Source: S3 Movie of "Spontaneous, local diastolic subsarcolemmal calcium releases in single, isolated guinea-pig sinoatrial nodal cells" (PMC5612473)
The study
The authors isolate single pacemaker cells from the sinoatrial node of guinea pigs and rabbits, load them with a calcium dye, and image calcium while the cells beat on their own, by confocal line scans and with a fast 2D camera, at baseline and with the β-adrenergic agonist isoproterenol.

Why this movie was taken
Line scans sample only one line, so the camera was used to view the whole cell. This is the second of three example guinea-pig cells, in control conditions (no isoproterenol); the same cell with the drug is in another movie. One grayscale panel: Fluo-4 fluorescence, brighter when calcium is higher. 63x oil objective, widefield camera, 35 °C, 512 x 160 pixels, acquired at 100 frames per second. The file has 501 frames; playback speed relative to real time is not stated. No clock or scale bar is visible in the frames supplied.

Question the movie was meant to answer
How does calcium change over time across the cell, during and between beats; are there any local changes, and if so where and when?

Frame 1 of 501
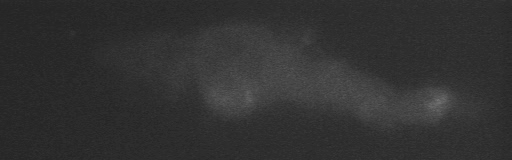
This is a single pacemaker cell from the guinea-pig sinoatrial node, long and irregular, with a broad middle that bulges on one flank and narrower ends. It needs no outside trigger: between beats, inward currents, including the funny current, drift the membrane toward threshold. L-type calcium channels then open, and in such cells the entering calcium normally triggers further release through ryanodine receptors on the sarcoplasmic reticulum. SERCA pumps calcium back into the store and the sodium-calcium exchanger expels it. Because each exchange cycle carries net inward current, any calcium released locally late in diastole could help push the membrane to its next beat. Viewing the whole cell should show whether such local releases occur, and where and when, without the drug.

The cell is probably between beats now, since Fluo-4 is only modestly above background along most of its length, as expected when cytosolic calcium is low; a single frame cannot rule out the tail of a transient. The signal is higher at one tapered tip and in the flank bulge, with a small spot beside the bulge. These could be local calcium release, but also thicker cytoplasm or dye trapped in organelles; only sites that flicker over time would count as release.

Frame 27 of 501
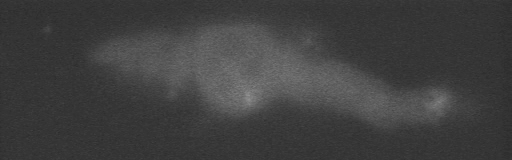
The cell ends a small local release and then fires a beat. Over frames 1 to 4 the flank bulge dims while the cytosol around it does not, so it was probably the tail of a late-diastolic release; a spot near the bend of the longer arm at frame 2 may be another. From frame 5 Fluo-4 climbs to a whole-cell peak near frame 8, then falls more slowly and is still raised now. The image background also brightens until about frame 10, latest around the shorter arm, so that arm's apparent lag in this beat is not reliable.

Between frames 8 and 12, as the rest of the cell starts to clear, a patch near the bend of the longer arm outshines everything, probably because ryanodine receptors there release late. The bulge brightens again briefly near frame 18, during recovery.

A round area in the middle brightens less than its rim and blends in as the cytosol falls. It is probably the nucleus, which holds no release sites. The tip and the spot beside the bulge persist, favouring fixed dye-rich structures.

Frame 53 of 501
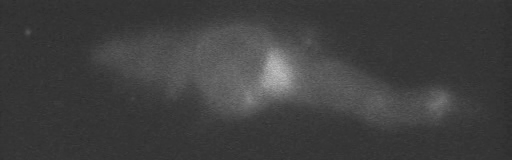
The cell releases calcium locally between beats. The beat's transient first keeps decaying, with Fluo-4 falling along both arms, probably as SERCA refills the store and the exchanger expels calcium. Then, between about frames 49 and 53, calcium jumps in one patch where the broad middle joins the longer arm. Both ends stay low, so this is not yet a whole-cell transient.

The patch spans much of the cell's width, too large for a single spark. Many neighbouring ryanodine-receptor clusters probably fired together, each recruiting the next, once the store had refilled and the receptors had recovered. Its sharp side borders the rounded middle, perhaps because the nucleus there lacks release sites. A faint spot in the arm near frame 40 may be a smaller release.

Unlike the persistent bright tip and flank spot, this site is new, making it the first clear diastolic release. Calcium extruded here would carry inward current and could hasten the next beat, but it might instead be the start of a wave.

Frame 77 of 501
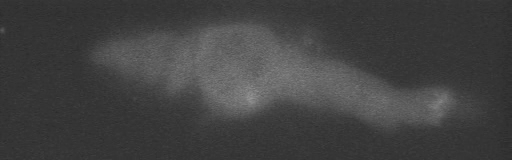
The cell fires its second beat after local releases at several separate sites, none of which grew into a cell-wide wave. The patch beside the nucleus fades and spreads along the nuclear edge from about frame 55. At frames 57 to 59, before the upstroke, the flank bulge brightens strongly and a weaker patch appears farther down the longer arm. From frame 60 both arms and the nuclear rim rise together, peaking near frame 62 with no front travelling from any patch. That fits an action potential opening L-type channels along the cell. The releases are therefore late diastolic: exchanger current from them could have helped reach threshold, but timing alone does not prove this.

The round area again changes less than its bright rim, strengthening its reading as the nucleus; both peak together, so no delay in nuclear filling is visible, though out-of-focus cytosol could hide one.

Release is also uneven during the beat. Around frames 67 to 70, as the cell is already recovering, a band near the bend of the longer arm flares and is gone by frame 73, as a patch there did in the first beat. Ryanodine receptors there probably fire late.

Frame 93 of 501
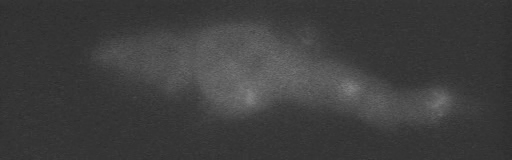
The cell releases calcium locally at several sites while the second beat's transient is still decaying. At frame 78 the flank bulge brightens slightly, and from frame 79 a compact patch flares beside the nucleus, where the broad middle meets the longer arm, at about the same place as the release near frame 53. This is probably a favoured site with dense or sensitive ryanodine-receptor clusters. Its calcium spreads along the nuclear edge by frame 82 and has nearly blended in by frame 88, as expected from diffusion, SERCA uptake and extrusion. The bulge brightens again at frames 82 to 84, and a small spot fires just short of the longer arm's tip at frames 84 to 86. No wave leaves any of them.

These releases come sooner after the beat than the patch near frame 53 did, so local release here is not confined to late diastole. No beat follows by frame 93, so they were not enough to trigger one promptly. As calcium falls elsewhere, a smaller, separate spot appears partway down the arm at frame 93, probably fewer clusters opening; whether it fades or spreads is not yet visible.

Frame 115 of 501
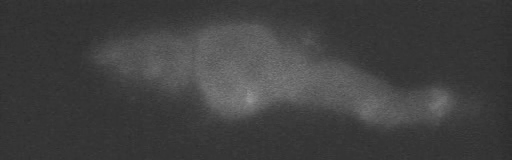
The cell clears its second beat, makes a run of weak local releases, and by frame 115 is starting a third beat. The spot in the longer arm peaks near frame 94 and fades by about frame 98 without spreading, as expected of a spark-like opening of a few ryanodine-receptor clusters. A fainter one follows in the same arm at frames 100 to 102.

Late in diastole more sites join. The flank bulge brightens slightly at frames 106 to 108, the nuclear edge next to the shorter arm at frames 109 to 111, and the favoured site only faintly at frame 109. Fluo-4 then rises slowly through much of the cell. At frames 114 and 115 the flank bulge and the bend of the longer arm are brightest, with both arms beginning to follow.

Separate sites with no front between them suggest summed spontaneous releases merging into an action potential's upstroke; L-type entry triggering some of them early is also possible. This beat follows the second by about as long as the second followed the first, although its preceding releases are much weaker than the patch near frame 53. Many small releases may therefore serve as well as one large one.

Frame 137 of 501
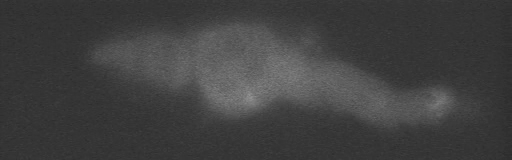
The cell completes its third beat, then releases calcium locally at two sites. The faint rise at frame 115 was the start of the beat: Fluo-4 peaks near frame 118 in both arms and around the darker nucleus, as expected when L-type entry triggers release along the cell. As most of the cytosol clears, the region near the bend of the longer arm keeps gaining calcium until about frame 121 and shows two patches at frame 122 before falling. Late ryanodine-receptor release there has now accompanied all three beats. No large arm release preceded this one, so weaker coupling to L-type channels is a possible cause.

From frame 129 a bright patch appears at the favoured site beside the nucleus, peaking at frame 130. It dims and spreads by frame 133 and is almost gone by frame 137, with no wave or new beat. The flank bulge fires separately at frames 134 to 136, as that patch fades. Release so early after a beat suggests the local store and receptors recover quickly, or were not fully used during the beat.

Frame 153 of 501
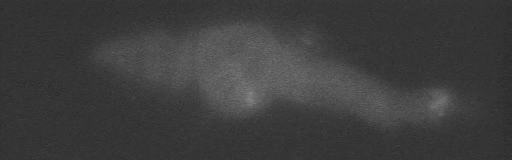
The cell returns to diastole and makes one brief, small calcium release. Fluo-4 keeps falling along both arms and the middle, slowly by frame 153, as expected when SERCA and the exchanger approach their resting balance.

At frame 148 a compact spot appears at the edge of the middle, where it meets the shorter arm, on the far side of the nucleus from the favoured site. It begins at frame 147, is fainter at frame 150 and is gone by frame 153. A weaker brightening occupied about the same place near frame 110, so this is probably another recurring site. It behaves like a spark-like opening of a few ryanodine-receptor clusters, too few to recruit neighbours, so its calcium diffuses away and is taken up.

The favoured site stays quiet, and no beat follows by frame 153. Judging by earlier intervals, the next is not yet due, so any contribution of this release to pacemaking remains untested. The flank spot and tip persist as calcium falls, again favouring fixed dye-rich structures.

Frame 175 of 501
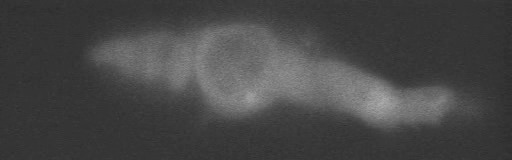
The cell makes late-diastolic releases at three sites, then fires its fourth beat. Calcium stays low to frame 160 apart from a small spot in the longer arm at frames 155 and 156. The flank bulge brightens first, at frames 161 to 163. From frame 164 Fluo-4 rises strongly in a patch at the favoured site beside the nucleus while both ends stay dim. By frame 168 both arms and the nuclear rim begin to rise, and by frame 170 the whole cytosol is high around the darker nucleus. Distant regions rising together fits an action potential opening L-type channels, rather than a wave from the patch.

A large favoured-site release preceded beats two and four but not three, yet the intervals are similar. Beat three had only weak releases scattered over several sites. Exchanger current from such releases may assist the final depolarisation without any one site setting the rate, although membrane voltage is not measured here.

The bend of the longer arm reaches its own peak near frame 173, after most of the cell has begun clearing. This fourth such beat in a row shows real late release there, not only slow removal.

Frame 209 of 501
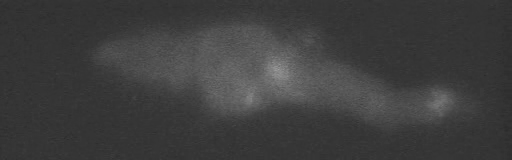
The cell clears its fourth beat, rests, and then releases calcium again at its favoured site. The bright bend of the longer arm evens out with its surroundings by about frame 181, so that local release ends quickly, and the flank bulge brightens faintly at frames 182 to 184. Fluo-4 then falls fast to about frame 186 and slowly to frame 203, as expected when SERCA and the exchanger have less calcium to move. The nucleus stays darker than its rim through frame 186, then blends in as the cytosol reaches its diastolic level.

No clear patch is visible at the favoured site soon after this beat, unlike after the second and third. From frame 204 to 207 the tip of the longer arm brightens by itself, so this otherwise steady structure also contains, or lies beside, a release site.

At frame 209 a compact patch appears where the nucleus meets the longer arm, while both ends stay low. Ryanodine-receptor clusters there have probably opened spontaneously. Earlier intervals would put the next beat around frame 222, so whether this release precedes it closely, or fades first, will test its possible role in pacemaking.

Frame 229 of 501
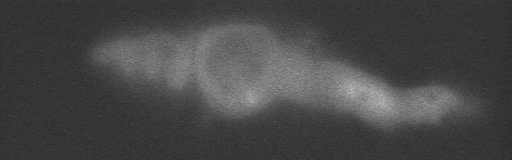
The cell makes a sequence of local releases and then fires its fifth beat. The favoured site peaks at frames 210 and 211, and its calcium spreads along the nuclear edge and fades by about frame 216. The flank bulge joins from frame 210 and a spot in the longer arm at frames 213 to 216. None becomes a cell-wide wave, but Fluo-4 does not fully return to its low: the nuclear rim and longer arm stay slightly raised and climb slowly from about frame 218. By frame 225 both arms are high around the darker nucleus, as expected when an action potential opens L-type channels along the cell.

The beat follows the favoured site's release by more than the second and fourth did, yet comes on schedule. That site alone therefore does not set the timing. In rabbit pacemaker cells the average timing of all local releases in a cycle, rather than any single one, predicts the next beat (PMC3695077), and several sites were active here.

By frame 229 most cytosol is clearing while a patch near the bend of the longer arm brightens, for the fifth beat running. Calcium rises there as its surroundings fall, so late ryanodine-receptor release is likely.

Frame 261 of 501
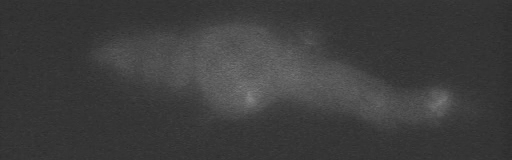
The cell clears its fifth beat, releases calcium once more at its favoured site and its flank bulge, then goes quiet. The late release in the longer arm has largely evened out by about frame 236. From frame 237, while Fluo-4 falls in both arms, a patch lights up where the nucleus meets the longer arm, peaking near frame 239; the flank bulge follows at frames 240 to 242. By frame 245 both have almost gone, with no wave or beat following. The cytosol then settles to a low, nearly even level through frame 261, and the nucleus blends in by about frame 250.

This is the third early release at the favoured site, after the second, third and now fifth beats. Its visible releases fall roughly 28 to 50 frames apart, at varying phases of the beat, so it probably fires on its own refilling and receptor recovery, only loosely tied to the action potential. That weakens the idea that it times each beat. The bulge often fires within a few frames of it, perhaps because both sites recover at similar rates. By earlier intervals, the next beat is due around frame 276.

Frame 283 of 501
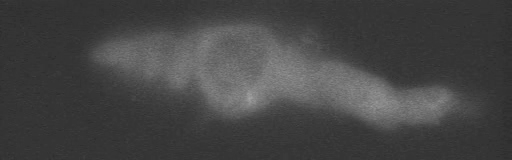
The cell makes small late-diastolic releases and then fires its sixth beat on schedule. Faint spots appear in the longer arm at frames 264 and 265. The flank bulge brightens at frames 269 to 272, and a spot in the longer arm follows at frames 273 and 274. At frame 275 the favoured site beside the nucleus is clearly ahead of both arms, which are only starting to rise; by frame 278 the whole cytosol is high around the darker nucleus. No front spreads from any site, so an action potential opening L-type channels along the cell again fits best.

The favoured site either began spontaneously just before the beat or was triggered early by calcium entry at sensitive ryanodine-receptor clusters. The bulge fired several frames earlier, so that release at least was diastolic, and its exchanger current could have contributed.

Near frames 280 and 281 the bend of the longer arm flares as the rest clears, for the sixth beat running, and is already fading by frame 283, although the longer arm stays higher than the shorter one. Late ryanodine-receptor release there fits better than slower clearance alone.

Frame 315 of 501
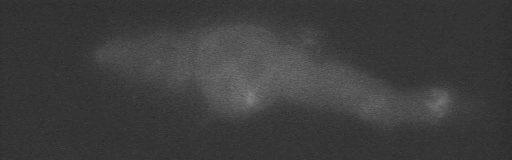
The cell clears its sixth beat and then makes three separate local releases without firing again. Fluo-4 falls quickly to about frame 288 and more slowly afterwards, and the longer arm loses most of its excess over the shorter one by frame 294.

At frames 290 to 292 the nuclear edge next to the shorter arm releases clearly, at about the place that fired near frame 148. At frame 298 the favoured site on the other side of the nucleus follows, peaking at frame 299 while both ends keep falling; by frame 304 its calcium has mostly dispersed into the adjoining arm. This is its fourth such early release, and it comes only about 23 frames after that site's last one, slightly shorter than the range I gave. The local store and ryanodine receptors must therefore have recovered quickly, or been only partly used by the beat.

By frame 304 a small spot appears near the bend of the longer arm, fading by frame 310. No front joins these sites, so they are probably independent. The bend is faintly uneven at frame 315, too weakly to call a release. The next beat is due around frame 328.

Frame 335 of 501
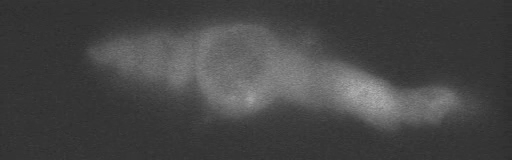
The cell makes a series of late-diastolic releases, then fires its seventh beat on schedule. The bend of the longer arm brightens briefly at frames 316 and 317, so its faint unevenness was the start of a small release. The flank bulge fires at frames 324 and 325. At frames 326 and 327 the favoured site and a spot in the longer arm light up while the shorter arm stays low, so these sites precede the whole-cell rise. At frame 328 the nuclear rim and the shorter arm are rising too, and by frame 330 the whole cytosol is high around the darker nucleus.

Three separated sites active just before the upstroke fit spontaneous ryanodine-receptor openings that together could supply exchanger current, followed by L-type entry along the cell. Early L-type triggering of the last two sites remains possible. The shorter arm rises in crosswise bands, perhaps because its release sites are clustered or its surface is folded.

By frame 335 the shorter arm and nuclear rim are losing calcium, but a broad patch near the bend of the longer arm has brightened. Late release there has now followed every one of the seven beats.

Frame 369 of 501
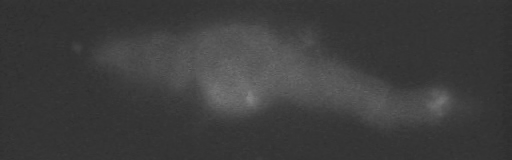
The cell clears its seventh beat, makes weak local releases at its favoured site and flank bulge, and late in diastole fires the bulge again. The flare in the longer arm is fading when, at frames 338 to 340, a modest patch appears where the nucleus meets that arm; by frame 346 it has blended in while the arms keep losing calcium. The bulge brightens slightly near frame 343. Early releases at the favoured site have now followed five of seven beats, starting about 11 to 23 frames after each upstroke, so I earlier overstated its independence: its early firing seems tied to the beat, perhaps through reopening as the local store reloads.

Fluo-4 then settles through frame 366. From frame 368 the flank bulge brightens as a broad area, while both arms stay low. Ryanodine receptors there have probably opened spontaneously, as they did late in diastole before several earlier beats. The bulge is therefore not merely thick or dye-rich cytoplasm but a second recurring release site. The next beat is due around frame 380.

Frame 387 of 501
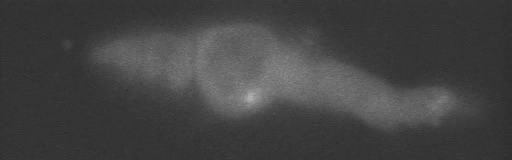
The cell ends its flank release, makes two small releases in the longer arm, then fires its eighth beat on schedule. The bulge has dimmed by frame 372, so its brightening was a transient release. A faint patch in the arm at frame 372 and a spot at its edge near the nucleus at frame 375 are each brief and weak, probably a few ryanodine-receptor clusters opening.

At frame 378 Fluo-4 rises slightly in both arms and the nuclear rim together; by frame 381 the cytosol is high around the dark nucleus, and brightest at the favoured site. That site was not ahead at frame 378, so L-type entry probably triggered its strong release in this beat.

Calcium then falls everywhere without a discrete late flare in the longer arm. By frame 387, however, the spot beside the bulge brightens as its surroundings dim. I had called it a fixed dye-rich structure; it may also be, or lie beside, an active release site.

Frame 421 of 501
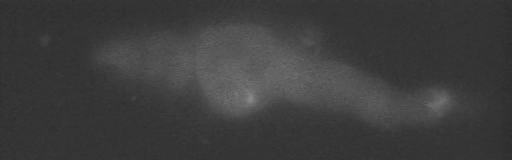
The cell clears its eighth beat and then makes strong local releases at its favoured site and flank bulge. Fluo-4 falls in both arms until about frame 404, and the nucleus blends in as the cytosol falls. The spot beside the bulge loses its extra brightness by about frame 391 but does not vanish, which suggests a brief release on top of a persistent dye-rich structure. A small spot near the nucleus-longer-arm junction shows briefly at frames 396 to 398.

No early patch is visible at the favoured site after this beat. Instead, from frame 411 the site fires strongly, peaking at frame 412 while both arms stay low; it is already fading at frame 415 and has largely dispersed by frame 421, with no wave or beat. The flank bulge follows at frames 416 to 418, as the first patch fades. The favoured site's release begins about 33 frames after the upstroke, so the 11-to-23-frame timing I gave is only a tendency. Its strong release during the beat may have left its store or ryanodine receptors needing longer to recover. The next beat is due around frame 430.

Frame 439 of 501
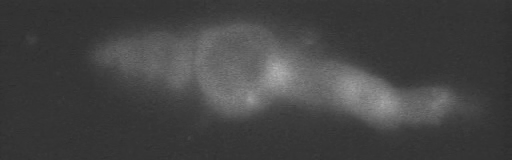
The cell fires its ninth beat on schedule, with local releases before its start and during recovery. The favoured site brightens weakly at frames 422 to 425 and a spot in the longer arm at frames 423 and 424, and Fluo-4 then rises slowly. At frames 428 and 429 the flank bulge, the bend of the longer arm and its tip brighten separately. The tip flares by frame 430 while both arms and the nuclear rim rise, and by frame 432 the whole cytosol is high around the darker nucleus. The tip either released just before the beat or answered L-type entry early; as near frame 205, it evidently contains a release site.

As most of the cell clears, a round patch ignites near the bend of the longer arm at about frame 435, restoring the late release that was absent from the eighth beat. By frame 439 its centre has dimmed and two bright spots flank it along the arm. This suggests a short wave running both ways, as ryanodine-receptor clusters recruit neighbours; two separate later releases are possible. The favoured site beside the nucleus also fires by frame 439, only about 9 frames after the upstroke, so its store cannot have been emptied by the beat or its previous release.

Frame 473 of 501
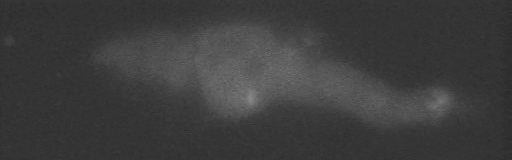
The cell clears its ninth beat, ends the releases that accompanied it, and late in diastole fires its favoured site once more. By frame 445 both spots near the bend of the longer arm and the patch beside the nucleus have blended into the falling cytosol. If the paired spots were a short wave, it died out within the arm, perhaps because ryanodine receptors ahead of it were still refractory after the beat. Fluo-4 then settles to a low level, and the spot beside the flank bulge brightens alone at frames 457 to 459, supporting a release site in or beside that dye-rich structure.

From frame 464 the favoured site fires where the nucleus meets the longer arm, peaking at frames 465 and 466 while both ends stay low. By frame 469 it is fading, and it has dispersed by frame 473 without a wave or beat. A spot at the bend of the longer arm follows at frame 468, and the flank bulge at frame 470. As in the eighth cycle, the favoured site released strongly around the beat and then again about 34 frames after the upstroke. Together the two cycles support a reload time that varies with how recently the site fired. The next beat is due around frame 481.

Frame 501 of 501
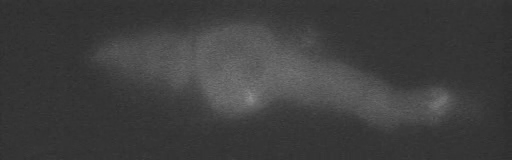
The cell releases calcium at several sites, fires its tenth beat on schedule and repeats its usual local releases as it recovers. The flank bulge brightens at frame 474 and spots in the longer arm at frames 474 to 476. From frame 477 the favoured site rises gradually and is clear by frame 480 while both arms are still low. By frame 482 the whole cytosol is high around the darker nucleus, again fitting L-type entry along the cell. Exchanger current from these sites could have assisted the last depolarisation.

At frames 485 to 487 most of the cell is clearing, but a round patch near the bend of the longer arm flares, probably late ryanodine-receptor release. The favoured site fires again at frames 490 to 493 and has mostly dispersed by frame 496; the flank bulge follows near frame 499 as Fluo-4 falls toward diastole.

The favoured site fired near frames 465, 479 and 492, so the history-dependent reload time I proposed does not hold; partial emptying of its store would explain such quick repeats. Across ten fairly regular beats, local release recurs at preferred sites without drug. Every beat from the second on was preceded by releases at more than one site, so the group of sites, rather than any single one, is the likelier aid to the rhythm.

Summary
This sinoatrial node cell paces itself. Membrane currents drift it to threshold, L-type calcium entry probably triggers ryanodine-receptor release along its length, and SERCA and the sodium-calcium exchanger then restore low calcium. The movie shows only calcium; voltage and currents are inferred. Ten whole-cell Fluo-4 transients begin near frames 5, 60, 115, 168, 222, 275, 327, 378, 430 and 480. The interval shortens slightly, from about 55 to 50 frames. No frame repeats another, so if each is one 10 ms exposure the cell beats about every half second. Both arms rise almost together around the darker, probable nucleus, so action potentials explain these transients better than waves.

Between and during beats, the cell also releases calcium locally. One favoured site, where the nucleus meets the longer arm, fires strongly, both late in diastole (frames 53, 165, 465) and in recovery (80, 130, 239, 299). The flank bulge is a second, weaker but recurring site, and small spots appear elsewhere. None visibly spreads through the cell.

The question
The movie answers the question clearly for space and timing, but not for purpose. Calcium rises nearly cell-wide at each beat, falls quickly and then slowly, and creeps up again over roughly the last ten frames of diastole. Strong local releases recur at the nucleus-longer-arm junction (frames 53, 165, 210, 412, 465). The flank bulge fires late in diastole (58, 162, 211, 270, 325, 369, 417, 474) and in recovery (83, 135, 241). Small releases occur in the longer arm (94, 214, 305), at the nuclear edge beside the shorter arm (110, 148, 291) and at the longer arm's tip (205, 430). Every beat from the second on follows releases at more than one site, although those before the third are weak, and early releases bring no prompt beat. In rabbit pacemaker cells the average timing of all local releases in a cycle predicts the next beat (PMC3695077). A similar group effect is plausible here, but without voltage it is unproven, and out-of-focus events could be missed.

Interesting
1. The longer arm's bend releases late in nine of ten beats, peaking as the rest recovers (frames 10, 68, 121, 173, 230, 280, 335, 436, 486); only the eighth lacks a distinct flare. Coupling between L-type channels and ryanodine receptors may be weaker there, delaying release. The pattern is clear, the cause uncertain. Imaging ryanodine receptors, L-type channels and membrane in the same cell would test it.

2. The favoured site fires near frames 465, 479 and 492, with a beat between. Its store may empty only partly, or its receptors recover unusually fast. I am fairly confident of the repeats, less so of the mechanism. A store-calcium dye, or partial SERCA block to lengthen the intervals, would help.

3. The round central area brightens less than half as much as its rim, but rises and falls with it. In rat ventricular cells nuclear calcium rises later and decays more slowly than cytosolic calcium (PMC6373492). No such delay is visible here, perhaps because out-of-focus cytosol above and below the nucleus dominates a widefield signal. A DNA stain with confocal scans, or a nucleus-targeted indicator, would show whether the nucleus follows each beat.

